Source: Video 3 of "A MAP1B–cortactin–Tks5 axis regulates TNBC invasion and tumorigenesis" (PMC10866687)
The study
The authors work on triple-negative breast cancer cells and ask what the microtubule- and actin-binding protein MAP1B does in their migration, invasion and invadopodia (actin-rich membrane protrusions that degrade extracellular matrix). Tks5, a scaffold protein of invadopodia, is one of the proteins they follow.

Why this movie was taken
It examines Tks5 in living rather than fixed cells. The cells are MDA-MB-231 stably expressing GFP-Tks5 and transiently expressing mCherry-α-tubulin (a microtubule component), so not every cell need carry the second marker. No drug or knockdown is mentioned. Panels are unlabelled; from the colours, top left (green) should be GFP-Tks5, top right (red) mCherry-α-tubulin, and bottom left their merge; bottom right is empty. Confocal imaging, 60x objective, cells on gelatin- or fibronectin-coated glass-bottom dishes. One image every 5 s for 25 min (300 frames, played at 30 fps). No clock or scale bar in the frames.

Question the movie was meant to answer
How is GFP-Tks5 distributed in a living cell over time, and how does its distribution compare with that of α-tubulin?

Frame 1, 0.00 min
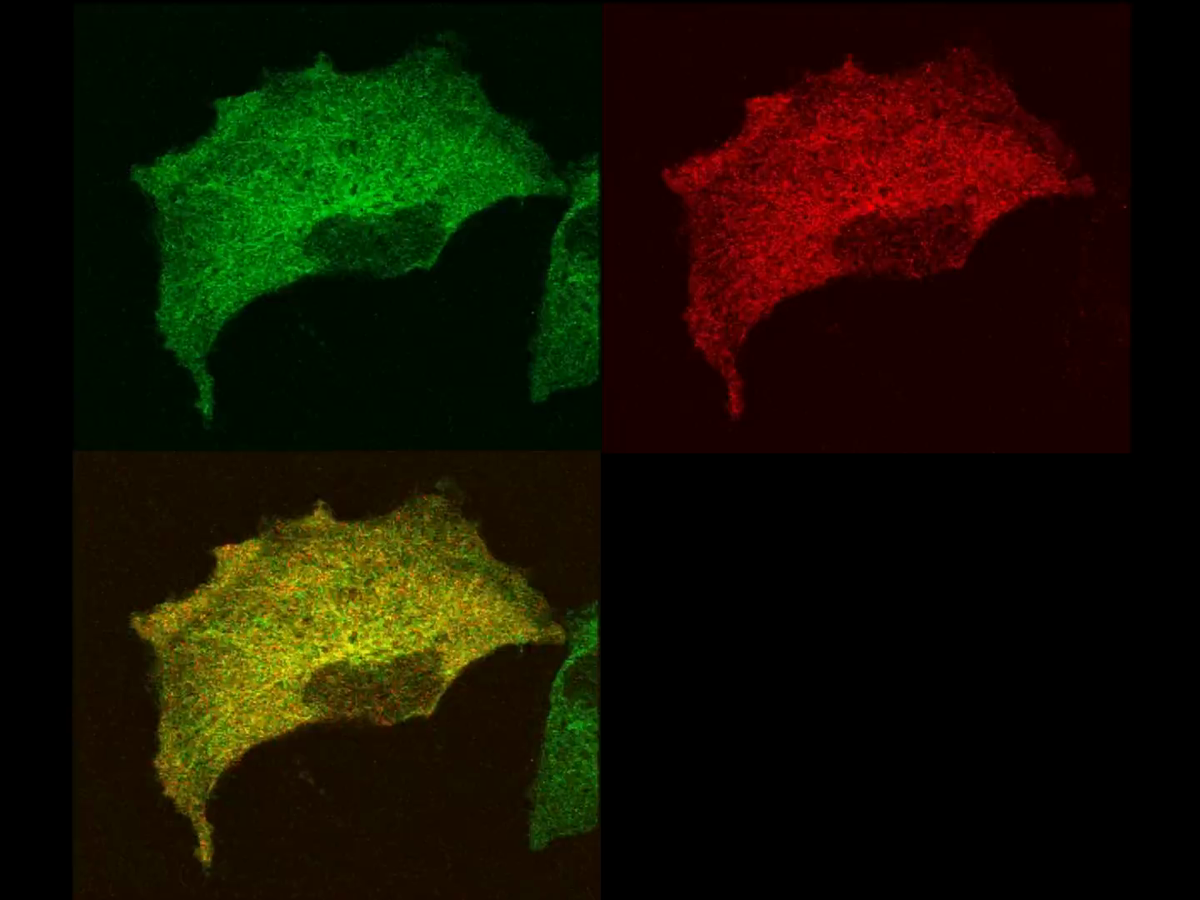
This MDA-MB-231 cell is spread and polarised, with most of its GFP-Tks5 distributed through the cytoplasm rather than gathered at obvious invadopodia. Tks5 is known from other work to bind membrane phosphoinositides through its PX domain and actin regulators through its SH3 domains (PMC5201011), which helps it scaffold invadopodia. Microtubules support these structures by carrying vesicles with the protease MT1-MMP (PMC9355896). MAP1B binds both microtubules and actin, so it could link the two systems; here, without perturbation, the question is whether Tks5 itself follows microtubules.

The cell has a broad convex margin with short protrusions, a concave opposite side with the nucleus close to it, and a narrow tail-like extension, so the convex side is probably the front, though one frame cannot show movement. Tks5 is low in the nucleus and forms a fine, partly fibrous meshwork, strongest beside the nucleus, where a microtubule-organising centre might lie. α-Tubulin fills much the same territory but looks grainier in this single noisy scan, so individual microtubules cannot yet be traced. The overlap therefore fits microtubule association but could partly reflect shared cytoplasm and cell thickness. The neighbour contains Tks5 with almost no mCherry-tubulin, which argues against GFP bleed-through producing the tubulin signal.

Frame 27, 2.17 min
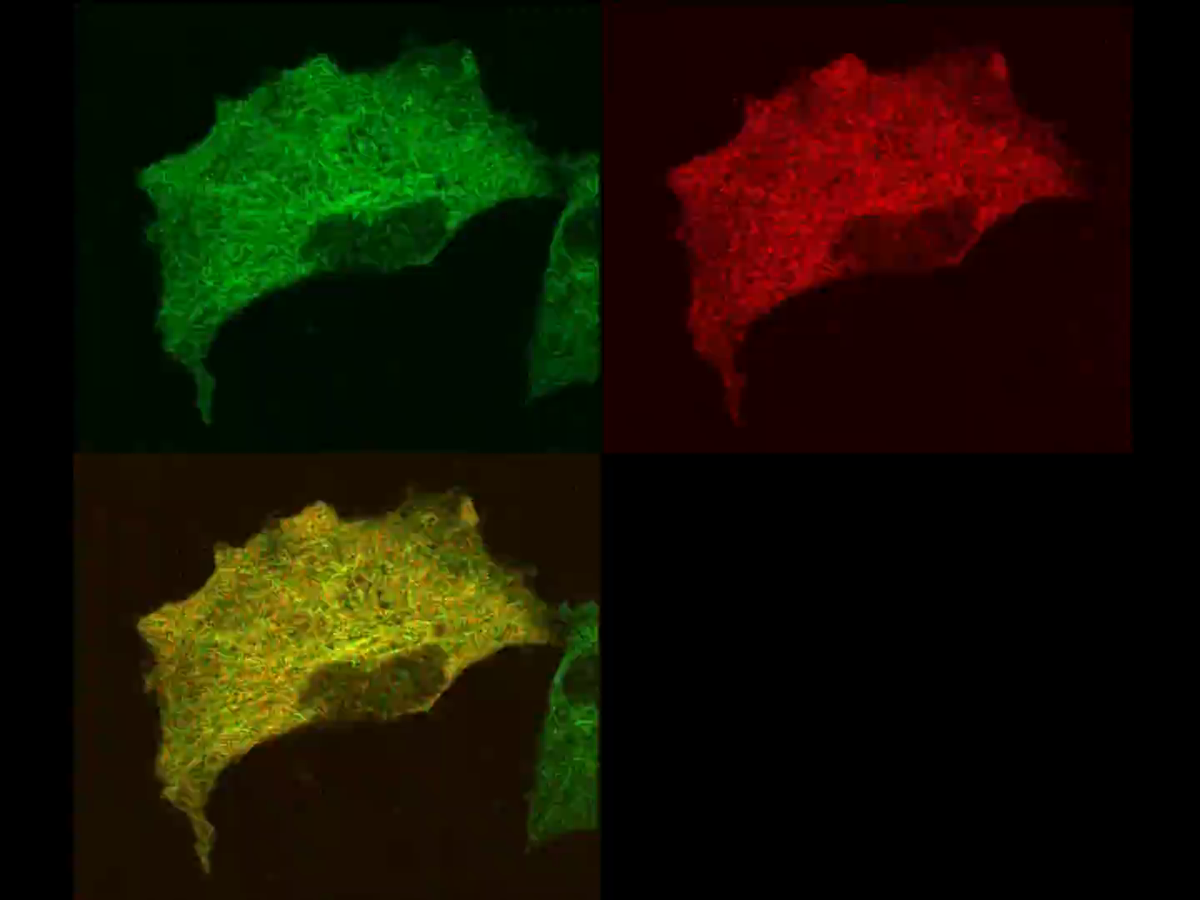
The cell keeps its body and nucleus in place while remodelling its convex margin, so it is exploring locally rather than translocating. Within about a minute, the pointed protrusion at the middle of this margin broadens into a rounded lobe, still present at 2.17 min. The far lateral tip draws back slightly. Actin assembly probably drives the broadening and contractility the retraction, but neither actin nor myosin is labelled.

Tks5 and tubulin both fill the new lobe, and both look bright at a neighbouring corner in the latest frame. Cytoplasm flowing in, or local thickening or ruffling, would explain this as well as specific recruitment.

Tks5 forms a band of fibres beside the nucleus from which strands fan toward the margin. Over the first half minute, α-tubulin shows the same fan, including strands toward the far lateral tip, so part of the Tks5 lies along microtubules from the start. The neighbour has Tks5 fibres almost without mCherry-tubulin, so tubulin signal leaking into the Tks5 image does not create them. Between about 1 and 2 min video compression blurs the fibres, so the short curled texture at 2.17 min is not new assembly. No Tks5 cluster is clear enough to suggest a forming invadopodium.

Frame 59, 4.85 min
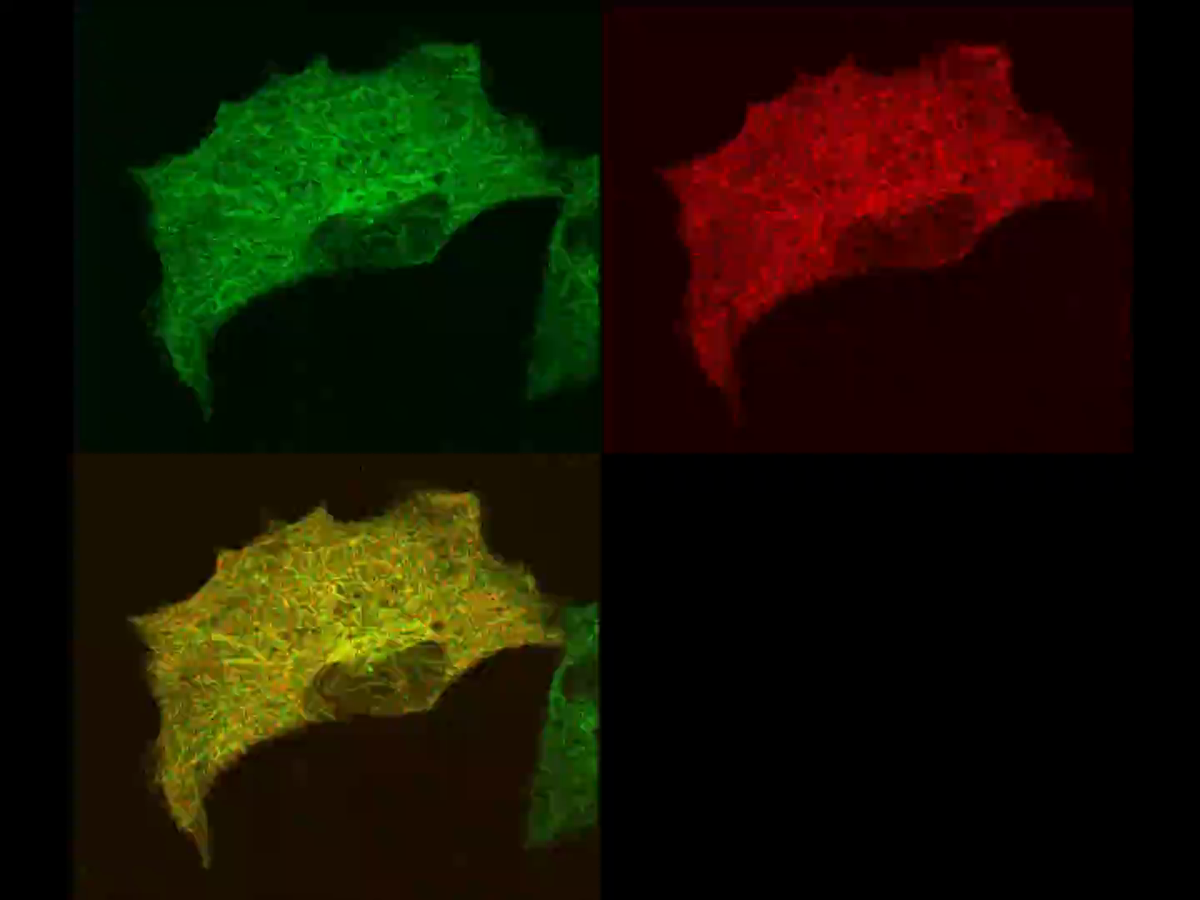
The cell is shifting protrusive activity along its convex margin while its body and nucleus stay put. The central lobe narrows back to a point. Meanwhile the corner nearer the neighbour, at first a thin, dim veil, spreads outward at about 4 min and becomes a fuller, flat-topped lobe. Local actin assembly probably pushes out a thin lamella that cytoplasm and microtubules then enter. Both markers fill it, so this is not selective Tks5 recruitment. The opposite lateral tip also extends, and the tail base widens as the narrow tail is absorbed into a wedge.

Tks5 fibres radiate from a bright zone beside the nucleus, and α-tubulin follows them closely, both on the strands toward the far lateral tip and in the finer mesh. This fits a microtubule array spreading from an organising centre. Fine filaments over the nucleus, fainter in tubulin, probably lie above or below it.

A small Tks5-rich spot appears over the edge of the nucleus by about 3 min and then stays in place. Tubulin is not enriched there, so it is distinct from the fibres. It could be a vesicle, an intranuclear body, an aggregate or an invadopodium under the nucleus; without actin or matrix labels none is established.

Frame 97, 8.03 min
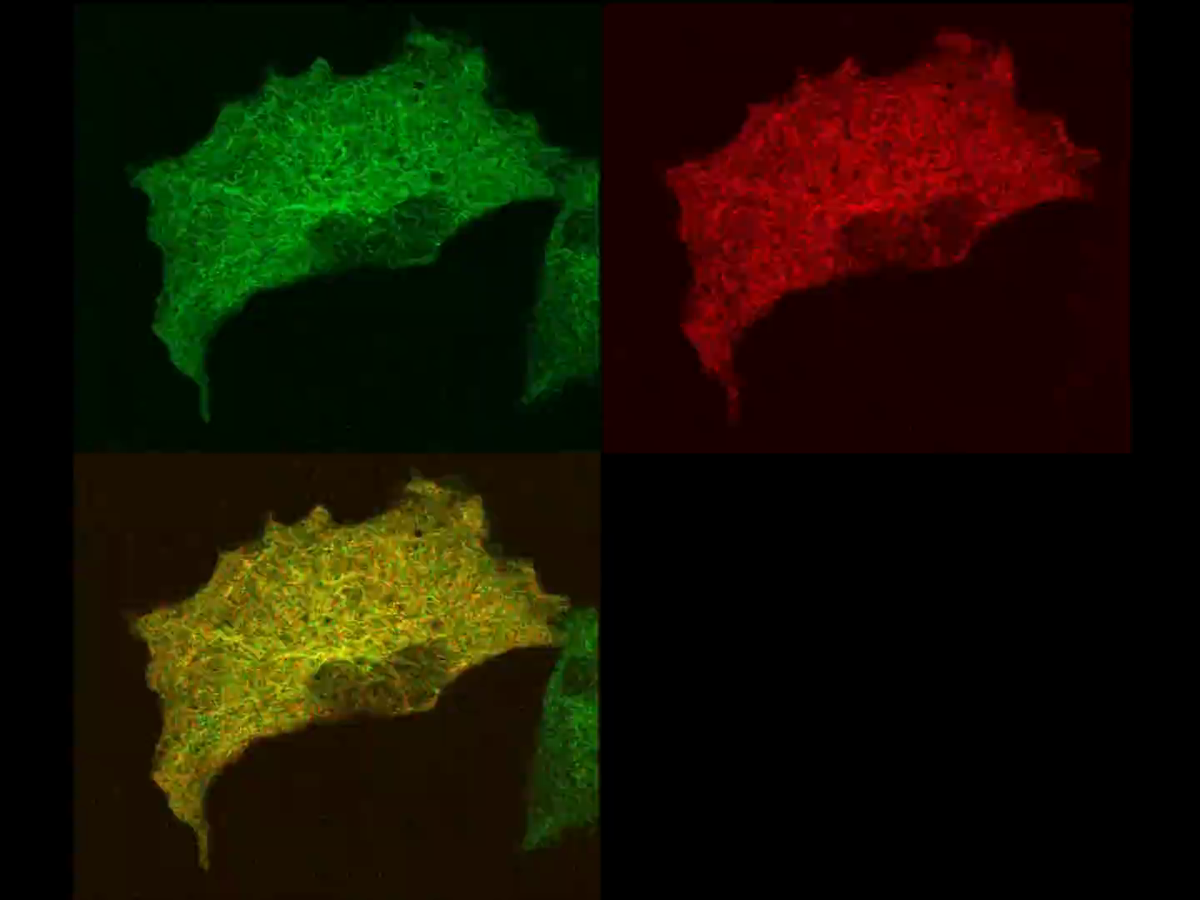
The cell keeps probing along its convex margin without moving its body or nucleus. The flat-topped lobe breaks up: from about 5 min a faint veil spreads beyond it, and by 7.4 min the leading part of this veil has become a bright ridge with a thinner zone behind, leaving two points. A small knob also forms beside the central protrusion. The margin facing the neighbour sends out a similar veil, which is better filled with Tks5 and tubulin by 8 min. This repeats the sequence of thin lamella first, fuller cytoplasm later. The tail thins to a thread again, so its earlier widening was temporary.

At about 7.4 min a small round vacuole that excludes both markers appears just behind the veil. Ruffles can fold over and seal into macropinosomes in other cells (PMC8355319), so it is probably one, though no fluid tracer shows the uptake.

Tks5 fibres still fan from the bright zone beside the nucleus, and α-tubulin follows the strand along the nuclear edge and those toward the far lateral tip, supporting microtubule association. The Tks5-rich spot over the nucleus stays in place through 8 min without tubulin enrichment. Its persistence makes a passing vesicle less likely, but its identity remains open.

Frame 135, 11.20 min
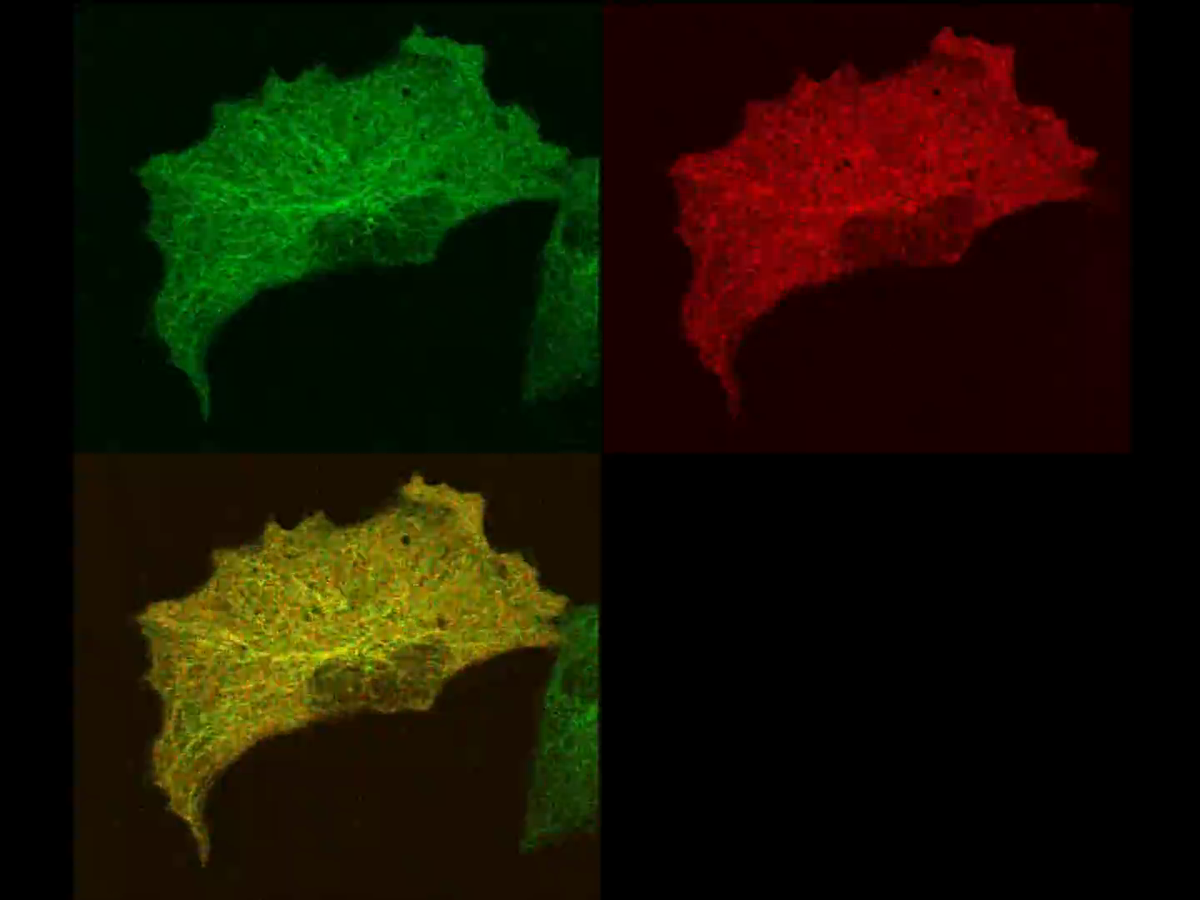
The cell is consolidating its newest protrusion while its body and nucleus stay in place. In the corner lobe that had split, the faint veil fills by about 9 min into a single projection with a bright rim. The leading point then starts to recede slowly, while the front becomes broad and flat-topped again by 11.2 min. A darker strip behind the rim persists from about 9 min in both markers, so the edge is probably thickened or folded, as in ruffling, with a thinner zone behind it. The margin facing the neighbour also fills into a scalloped lobe, while the opposite lateral tip draws back slightly, so gain and loss of area remain local.

The vacuole behind the lobe holds its position until about 9.4 min and then starts inward, as expected of a macropinosome, though its transport machinery is not seen.

Tks5 fibres fan from beside the nucleus toward the convex margin, and others run toward the lateral tips and tail. α-Tubulin follows the strand from the nuclear edge toward the retracting tip and much of the finer pattern, which favours Tks5 lying along microtubules. The Tks5-rich spot over the nucleus remains fixed and without tubulin, still unidentified.

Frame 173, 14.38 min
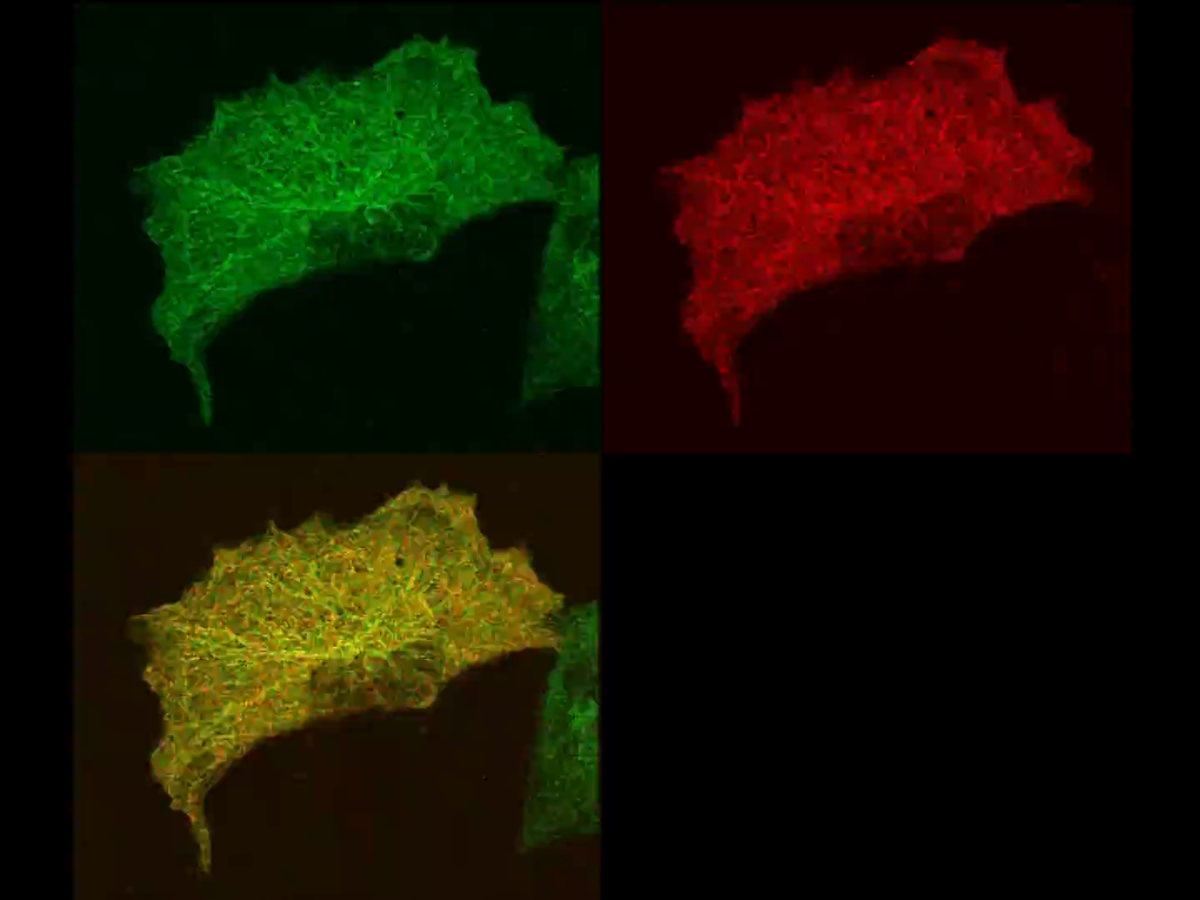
The cell continues to draw back the corner lobe while its body and nucleus stay in place. The lobe's leading point keeps receding, as it has since about 9 min, and its flank toward the central protrusion fills out, leaving a blunter, rounder front. The darker arc behind its rim persists in both markers, which suggests a thinner zone behind a thickened or folded edge, as in ruffling, rather than selective loss of Tks5. The vacuole that appeared behind this lobe moves steadily inward, consistent with a macropinosome carried toward the cell centre. At the rear, the tail base rounds up and leaves a thin tether, probably because the cortex contracts while the tip stays attached.

Tks5 fibres keep their focus beside the nucleus, but many between it and the convex margin now look curved. Buckling microtubules would explain this, though individual fibres cannot be followed. α-Tubulin shows the same strands from the focus to the far lateral tip. By 12.7 min both markers also show thin strands crossing the nuclear region, probably above or below the nucleus. The case for association therefore strengthens. The Tks5-rich spot over the nucleus remains in place and lacks tubulin, so it is not simply a crossing of microtubules.

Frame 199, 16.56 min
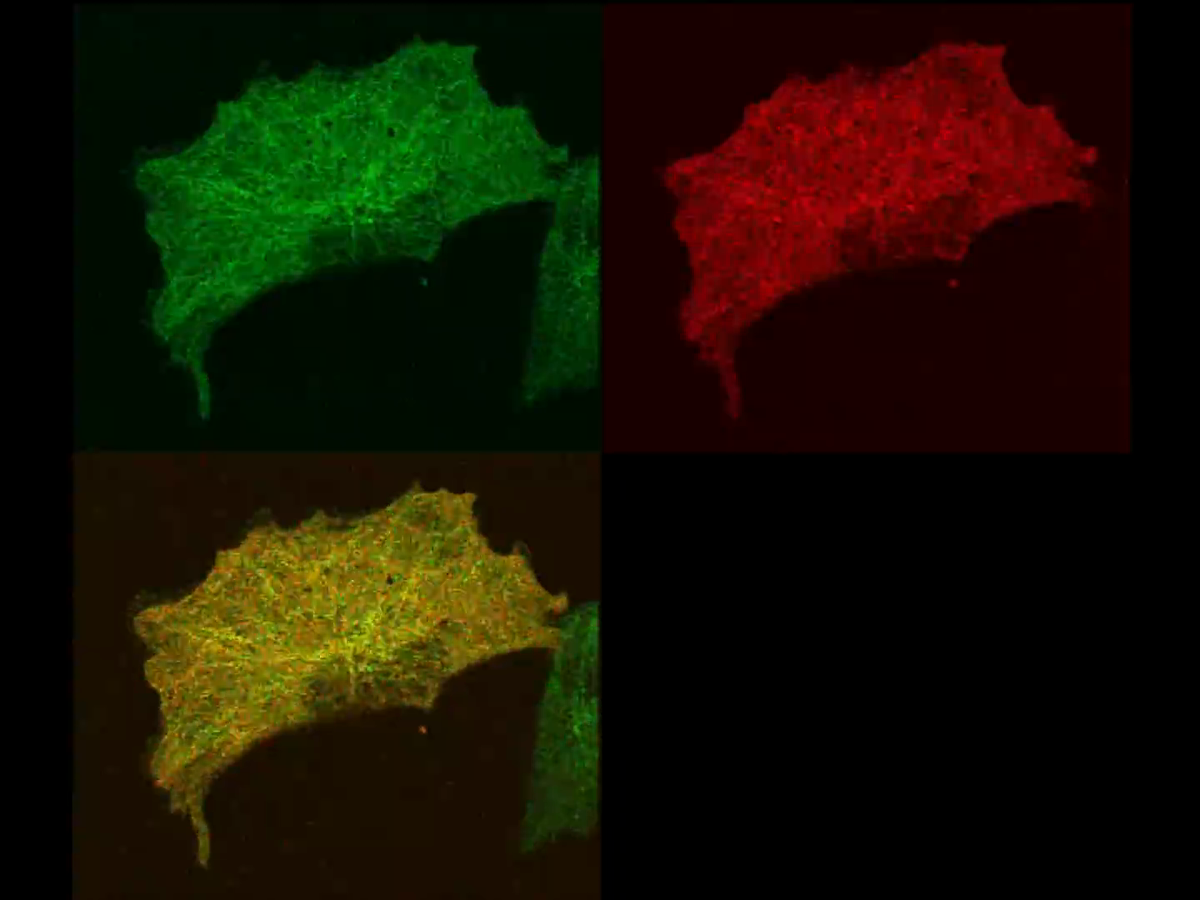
The cell now shows its Tks5 fibres as a star spreading from one bright focus beside the nucleus, while body and nucleus stay in place. The strands crossing the nuclear region become more distinct by about 15.4 min, and α-tubulin traces the clearest of them and those toward the far lateral tip. This shared radial layout fits microtubules growing from a centrosome-like organising centre, with Tks5 along them. The strands probably pass above or below the nucleus, so a small shift in focus could have revealed them rather than new growth.

Remodelling stays at the margin. The corner lobe largely holds its shape, so its retraction has slowed, and the vacuole it shed continues inward. The far tip becomes blunter behind a faint veil, and the tip touching the neighbour forms a small knob containing both markers. The edge below the nucleus draws to a point, and a nearby speck outside the cell brightens in both markers. It could be the tip of a fine process or a shed fragment; no connection is visible. The Tks5-rich spot over the nucleus is still present, close to the focus but separate from it and without tubulin.

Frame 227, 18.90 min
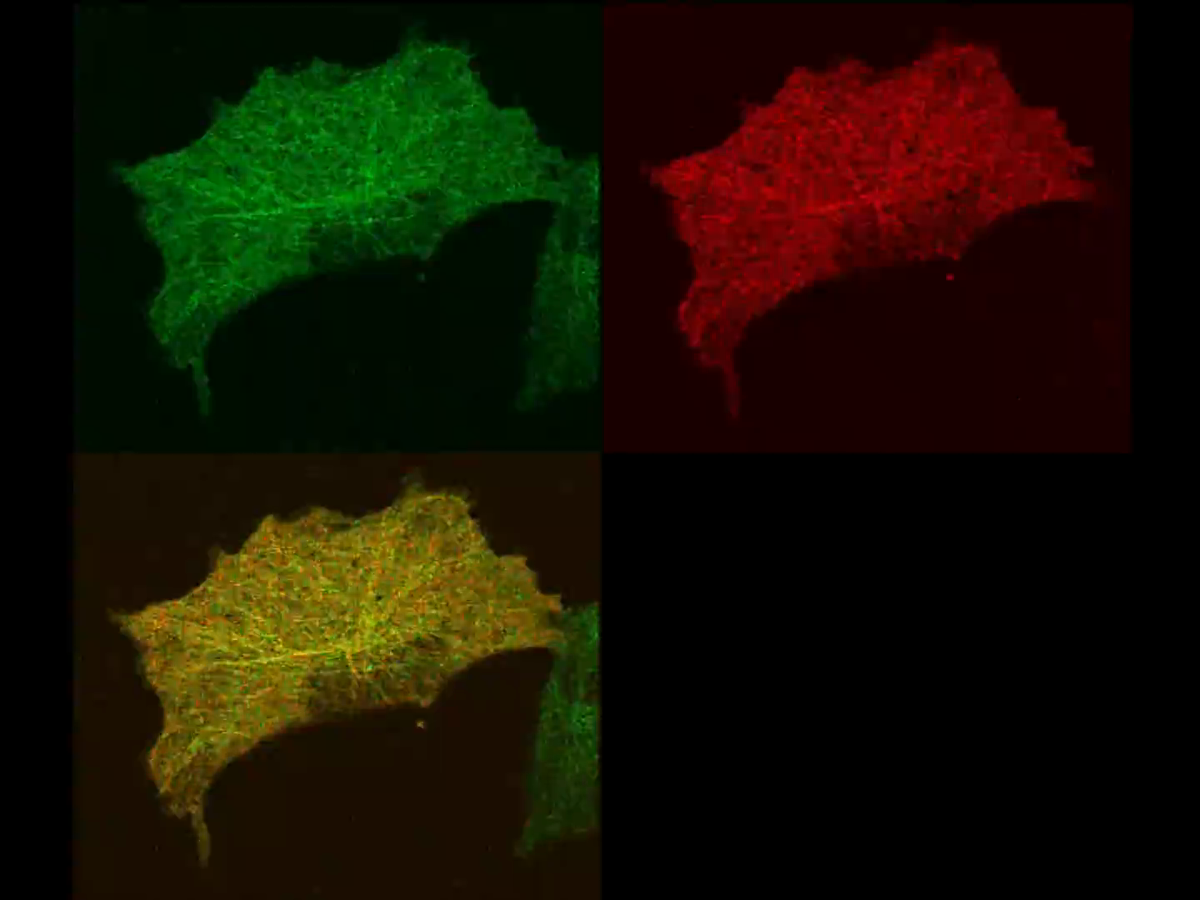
The cell's Tks5 now lies along a long, nearly straight strand running from the focus beside the nucleus toward the far lateral margin. It builds up from about 15 min, is distinct by 17.7 min and is strongest around 18.7 min. α-Tubulin traces the same strand with the same rise, and also traces the one crossing the nuclear region. This is the clearest match so far and strengthens the case that Tks5 associates with microtubules, probably a bundle here. Because both markers sharpen together, fibres gathering or moving into focus explains the change better than Tks5 newly binding.

At about 17 min a faint veil spreads around the central protrusion and partly fills with Tks5 by 18 min. The far lateral tip reverses its blunting and extends to a point by 17.7 min, then further by 18.9 min. Both markers enter it, but the straight strand is not seen reaching the tip, so microtubule-guided extension is only a guess. The corner lobe puts out a faint new veil, probably renewed actin-driven protrusion, and the inward-moving vacuole becomes hard to follow after about 18.7 min. Body and nucleus stay put, and the Tks5-rich spot over the nucleus persists without tubulin.

